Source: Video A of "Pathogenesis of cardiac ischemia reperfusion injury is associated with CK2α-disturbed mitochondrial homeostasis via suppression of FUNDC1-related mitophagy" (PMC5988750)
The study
The authors use mice with a cardiac-specific CK2α knockout, and cultured mouse cardiomyocytes treated with siRNA, to test what CK2α does in ischemia reperfusion injury. In culture the injury is mimicked by 45 min of hypoxia followed by 6 h of reoxygenation (HR).

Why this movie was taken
It is one of four videos (A-D) of spontaneous contraction in primary cardiomyocytes isolated from wild-type mice, with or without CK2α siRNA, in the HR experiment. The caption says only "Video A", so which condition it shows is not stated; by order it may be the untreated or control-siRNA culture, but this is unsure. The view is a single panel of transmitted-light microscopy with no fluorescent marker, label or clock. Frame interval and scale are not given; many frames are repeats (about 433 distinct of 1793).

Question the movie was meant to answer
Do the cardiomyocytes in this culture contract spontaneously, and with what rhythm and amplitude?

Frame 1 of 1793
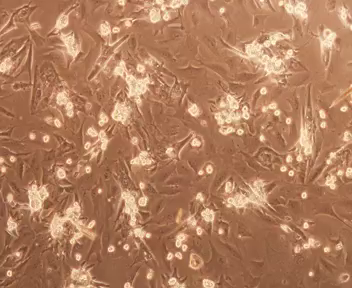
This is a mixed primary culture of mouse heart cells, whose cardiomyocytes can beat without nerve input. In cultured cardiomyocytes generally, a spontaneous depolarization opens L-type calcium channels, the entering calcium triggers further release from the sarcoplasmic reticulum through ryanodine receptors, and the sarcomeres shorten. Pumping calcium back by SERCA and NCX relaxes the cell. Gap junctions can spread each beat to touching neighbours, and mitochondria supply most of the ATP for both crossbridges and pumps. Hypoxia-reoxygenation strains that supply and calcium handling, so rhythm and amplitude give a functional readout of injury and of what CK2α loss changes. The condition here is not stated.

The culture is attached but patchy. Thin, spread and spindle-shaped cells form a loose network, and thick, phase-bright clusters sit on it, sending tapered processes onto the substrate. The clusters are probably aggregated cardiomyocytes, the likeliest places for coordinated beating, while many of the flattest cells may be fibroblasts; without a marker, I can't separate them. Scattered round, refractile cells are poorly spread, and may be dying, detached or never attached, so they don't by themselves indicate reoxygenation injury. A single frame can't show contraction; the test is whether clusters and their processes shorten and recoil repeatedly.

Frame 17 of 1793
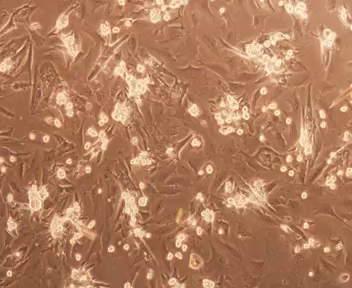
The cardiomyocytes begin a beat here. After about a dozen still frames, clusters across the field start to shift together near frame 16, each by only a small fraction of its width, while cell-free and thinly covered ground stays put. The shift has the pattern expected of sarcomeres shortening inside anchored clusters: the small spiky cluster, the round cluster and the cells between them all move, and each drags only its own processes.

Clusters that start together are probably driven by one excitation that spreads between them, since each beating on its own would drift out of step; a single onset can't yet prove that. The calcium rise behind it isn't recorded. The scattered round, refractile cells stay in place, so they probably don't contract themselves and aren't pulled by those that do. The picture is still soft at this stage, so I wouldn't put a size on this first contraction.

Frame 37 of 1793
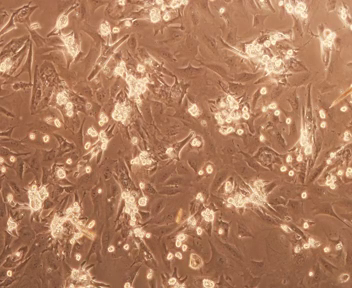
The cardiomyocytes relax from the beat that began near frame 16. By about frame 31 the clusters have returned toward their resting outlines and then hold still, so the shortening was brief and fully reversible, as expected when SERCA and NCX clear calcium and crossbridges detach. Nothing stays drawn in, so this first cycle gives no sign of contracture.

The spread cells look more detailed only because the picture sharpens during this same stretch, not because they have spread or become granular. That clarity does refine my first note: flat cells fill more of the ground between clusters than "patchy" and "loose network" suggested. The clusters therefore probably sit on or within a fairly extensive adherent layer. If many of these cells are fibroblasts, they would add mechanical load and limit visible shortening. In cultured mouse heart cells, fibroblasts can also join myocytes electrically, carrying excitation more slowly than a chain of myocytes would (PMC3123623), but nothing here yet shows that coupling.

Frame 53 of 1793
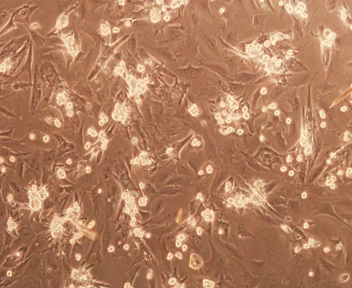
The culture is between shared beats: after the first contraction most clusters rest, and no common pull runs through them. A few sites nevertheless move by themselves. The cluster cut off by the edge of the field, the lower end of the column of cells, the rod-bearing cluster and a rounded cell at the end of another spiky cluster each shift slightly, at moments when the small spiky cluster is still.

Such local motion between beats probably comes from single myocytes or small groups firing on their own, because coupling is incomplete or because their calcium stores release spontaneously. The outlines alone can't choose between these. The elongated cell stretched between two small groups of rounded cells barely changes, so these local twitches do not travel far. Resting outlines are kept, with no sign of contracture, and one beat is not enough to give a rhythm.

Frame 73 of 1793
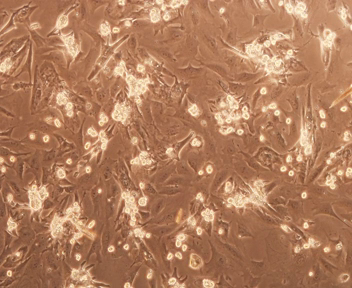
The cardiomyocytes remain in the pause between shared beats. The spiky cluster and its smaller neighbour, anchored to a rounded cell through a thin process, make no pull as large as the earlier beat. Small, unsynchronized movements continue at scattered sites, strongest in the cluster cut off by the edge of the field. The pause since the first contraction already lasts more than twice as long as the contraction did, so diastole takes up most of the cycle here. That leaves time for calcium to return to the sarcoplasmic reticulum.

A few stiff, straight-sided rods, one lodged against a spiky cluster, keep their length. Freshly isolated adult ventricular myocytes can be rod-shaped, but without visible striations or shortening these could equally be fibres or other inert material, so I wouldn't count them as resting myocytes. The unchanged cell attachments again show no progressive contracture or detachment, and the condition of the culture remains open.

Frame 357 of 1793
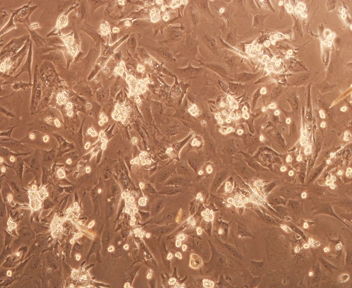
The cardiomyocytes beat spontaneously and largely together. Four shared contractions begin near frames 85, 157, 226 and 307, at intervals of 69 to 81 frames. In each, the small spiky cluster, the rod-bearing one, the round cluster and the fan of rounded cells start within about six frames of one another, stay shortened for roughly 18 frames and return to the same outline. By frame 357 they are at rest again.

Clusters separated by wide stretches of flat cells keep step for beat after beat, which makes electrical coupling through the adherent layer the likeliest link, whether by thin myocyte strands or by fibroblasts. Independent pacemakers with the same rate would drift apart. The clusters are therefore contractile, and their calcium release and reuptake probably cycle with them. Full recovery after every beat argues against contracture here, but it doesn't identify the CK2α condition.

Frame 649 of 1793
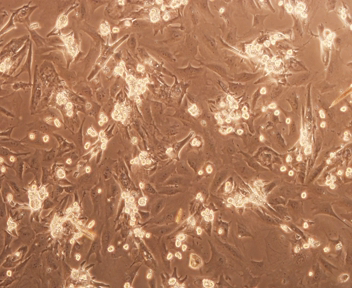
The shared rhythm continues with four more beats, starting near frames 373, 445, 517 and 583, at intervals of 66 to 72 frames. The group of rounded cells that fans tapered processes over the flat layer moves with the spiky clusters at each one and then recovers its span; frame 649 falls in the rest before the next beat. Amplitude holds nearly steady from beat to beat, so there is no alternation of strong and weak contractions to suggest failing calcium cycling.

The cluster cut off by the edge of the field keeps looser time. It often starts several frames ahead of the rest, and it adds movements of its own near frame 616. It may lie closer to the site that paces the network, or be pulled by cells outside the view. The myocytes settle at the same resting length after each beat, so contracture is not developing. None of this identifies the CK2α condition.

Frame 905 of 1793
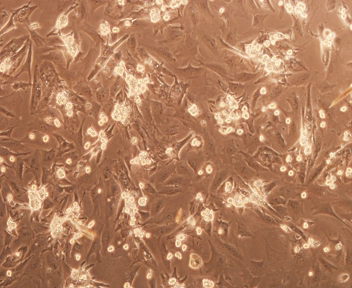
The cardiomyocytes beat together three more times, near frames 658, 733 and 811, and then pause. The pair of joined clusters over the flat layer takes part in each beat, but not as one block: the lower edge of the upper cluster reaches its greatest displacement about 18 frames after the main contraction begins, when most other clusters are relaxing. That delay could be late activation through a poorly conducting bridge, or a passive pull as its neighbours let go.

Frame 905 comes 94 frames after the last shared onset, already later than any earlier beat in the series. The big cluster with long straight processes and the one cut off by the edge of the field have started to move while the others are still at rest. Excitation is probably beginning on that side. The long wait could come from a slower pacemaker or from an impulse that failed to spread. It isn't loss of excitability, because part of the network is active.

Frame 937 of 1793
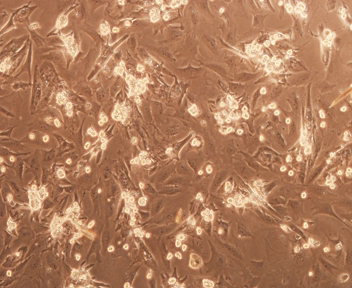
The pause ends with a shared contraction that begins near frame 913 and relaxes by about frame 934, so frame 937 shows the cells just returned to rest. The small fan of rounded cells that grips the flat layer, the spiky clusters and the round cluster all move, and then recover their spacing. Because the big cluster with long straight processes moved about 10 frames earlier, activity probably spread from that side to the rest of the network.

The interval before this beat, about 102 frames, is the longest so far, and the contraction is slightly larger than those before it, by roughly a tenth. In many cardiac preparations a longer rest lets the sarcoplasmic reticulum load more releasable calcium, which would strengthen the next beat; that fits, but one example can't establish it. Complete relaxation after the larger beat suggests that calcium removal keeps up. The CK2α condition stays unknown.

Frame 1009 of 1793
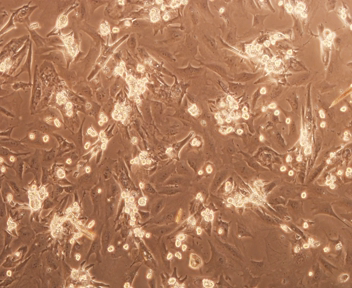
The cardiomyocytes contract together again near frame 985, about 72 frames after the previous beat, so the rhythm returns at once to its usual interval. At frame 1009 the culture is not at rest: the clusters are still partway through relaxation.

The rod lodged in one cluster works as a small lever. Its free end shifts with the beating cells and returns, so the rod is gripped by the cluster and moved passively rather than lying loose on the substrate. The nearby fan of rounded cells and the column of cells on the flat layer move at the same beat. This contraction is a little weaker than the one after the long pause, close to the ordinary size, which again fits calcium release depending on the rest before it. The cells show no new rounding, and their shortening is reversing, so contracture is not developing.

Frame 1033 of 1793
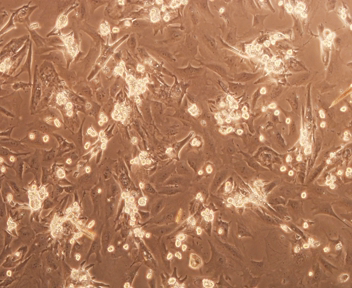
The cardiomyocytes finish relaxing from the beat near frame 985, reaching rest by about frame 1021, and no shared contraction follows in this short interval. The elongated cell stretched between two small groups of rounded cells settles back with them, and the small spiky cluster then keeps its outline. Relaxation is slower than contraction: clusters reach their shortened shape within a few frames but take about 20 or more to recover. That asymmetry is usual in cardiac muscle, where calcium removal and crossbridge detachment lag behind release.

During the rest, a few sites move locally. The cluster cut off by the edge of the field, the lower end of the column of cells and the rod-bearing cluster shift while most of the network is quiet. Only part of the culture follows the common rhythm strictly, so some myocytes are probably poorly coupled or release calcium spontaneously between beats. This brief rest says nothing about the CK2α condition.

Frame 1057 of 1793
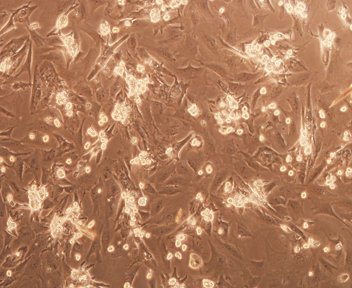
The culture is in diastole and then begins to leave it. The clusters rest until about frame 1045, and by frame 1057 slight movement in the shared pattern appears, earliest in the cluster cut off by the edge of the field, so another beat is starting. It comes about 72 frames after the previous onset, as expected from the established rhythm.

The long bundle of spindle-shaped cells beside the round cluster is a useful strain gauge, because cells lying roughly parallel would add up their shortening along one axis. It moved with several earlier shared beats, though less than the clusters, and it shifts slightly again here. Either it contains myocytes or its neighbours tug it; without a marker I can't tell which. The granular, spread cell nearby also moves a little between shared beats, which suggests that not every contractile cell sits in a phase-bright cluster. The CK2α condition remains undetermined.

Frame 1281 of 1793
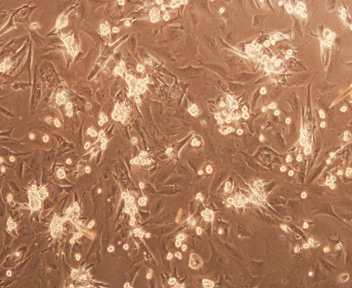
The cardiomyocytes keep beating together, with three shared contractions near frames 1063, 1141 and 1222, at intervals of 78 and 81 frames. The rounded cells with the fan of tapered processes, the round cluster and the strand of elongated cells leading from the fan move at each one and recover. Frame 1281 lies in the rest before the next beat. The second contraction is slightly larger than its neighbours, within the usual spread.

The shortening is small, a few per cent of a cluster's width, because the myocytes pull against their own adhesions and against neighbours that don't contract. The fan's straight processes are probably also under steady tension from non-muscle actomyosin, which needs no excitation; the beat adds to that tension briefly. Resting spans are unchanged, so there is no lasting contracture. A stable rhythm with full relaxation shows that excitation and contraction are working here, but it can't say whether CK2α is present.

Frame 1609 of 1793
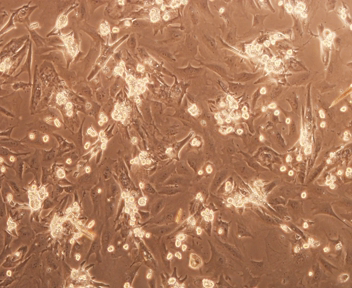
The cardiomyocytes contract together five more times, near frames 1291, 1363, 1432, 1501 and 1573, and the rhythm is at its steadiest, with intervals of 69 to 72 frames. The fan of rounded cells, the neighbouring clusters and the elongated cells between them return to the same spacing after each beat; frame 1609 shows them at rest.

The lone round cells resting on the flat layer act as passive markers. They do not shift with the beat, and neither does the flat layer under them, so shortening is concentrated in the clusters and the cells directly attached to them rather than in one contracting sheet. The rhythm nevertheless reaches distant clusters, so excitation crosses ground that does not visibly contract. Fibroblasts or thin myocyte strands could carry it. Contraction videos are usually recorded in real time, so this one may last only about a minute. Slower reoxygenation injury could therefore be under way unseen.

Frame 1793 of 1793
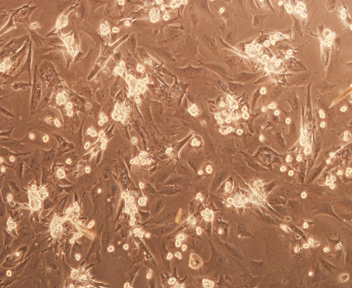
The cardiomyocytes beat together twice more, near frames 1657 and 1735, and the movie ends with most clusters at rest. The rounded cells with the fan of tapered processes and the clusters on either side move at both beats and recover, as strongly as at the start, so contraction has not faded over the recording. A few sites, such as the lower end of the column of cells, still move on their own between beats.

My first note called the phase-bright clusters the likeliest places for coordinated beating, and this has held up: they contract in step, over distances that require a common trigger.

For the movie's question, the culture contracts spontaneously with a slow, fairly regular rhythm and a small, steady amplitude. Excitation, calcium release and relaxation must therefore be working in many of these cells. Whether that reflects an untreated culture, CK2α loss or recovery after reoxygenation can't be told without knowing the condition.

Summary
The culture combines thick, phase-bright clusters with an adherent layer of flat and spindle-shaped cells. In cultured cardiomyocytes generally, spontaneous depolarization admits calcium, the sarcoplasmic reticulum releases more, sarcomeres shorten, and SERCA and NCX restore rest.

The cardiomyocytes beat together 24 times. The first contraction starts near frame 16 and the last near frame 1735. At each beat nearly all the clusters shift within a few frames of one another, stay shortened for about 18 frames, and return to the same outline. The lone round cells and the flat ground between clusters stay still, so this is contraction rather than drift or compression. The stills compared early on mostly fell in the rests between beats. A few sites also move on their own between shared beats. No contracture or detachment develops, and contraction does not weaken by the end.

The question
Yes, these cardiomyocytes contract spontaneously, and most clusters do so in step. The rhythm is slow and fairly regular: intervals average 75 frames and range from 66 to 102, with a spread of about 10%. If playback is real time at 30 frames per second, which isn't stated, this is roughly 24 beats per minute.

Amplitude is small but steady. Clusters typically shift by about one pixel or less; the most mobile parts of the small spiky cluster move about 4% of its width. Without a scale I can't give a length. The companion videos B, C and D beat too. Judged the same way, C is slower (typically about 110 frames per beat), D is close to this one (about 80), and B is less synchronous, with an uneven rhythm. Each is one field of unstated condition, so I can't assign the differences to CK2α or to reoxygenation.

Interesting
1. Distant clusters beat in step although the ground between them does not visibly contract. In cultured mouse heart cells, fibroblasts can link myocytes electrically (PMC3123623), and thin myocyte strands could do the same. I'm sure of the synchrony and unsure of the path. Connexin-43 and troponin staining with voltage imaging would show it.

2. The longest pause, about frames 811 to 913, ends with the large cluster with straight processes moving about 10 frames before the rest, and the next shared beat is about a tenth larger than those before it. A longer rest may let the sarcoplasmic reticulum load more calcium. I'm fairly sure of the pause and of the early start, and unsure of the cause. Calcium imaging would separate slow pacing from failed spread.

3. Some sites keep looser time. The cluster cut off by the edge of the field often leads and adds movements of its own. A granular, spread cell beside the long bundle moves with the shared beat and again later in most cycles. It is probably a contracting myocyte rather than a stressed fibroblast, but a tug from neighbours isn't excluded. Alpha-actinin staining and single-cell calcium imaging would tell.

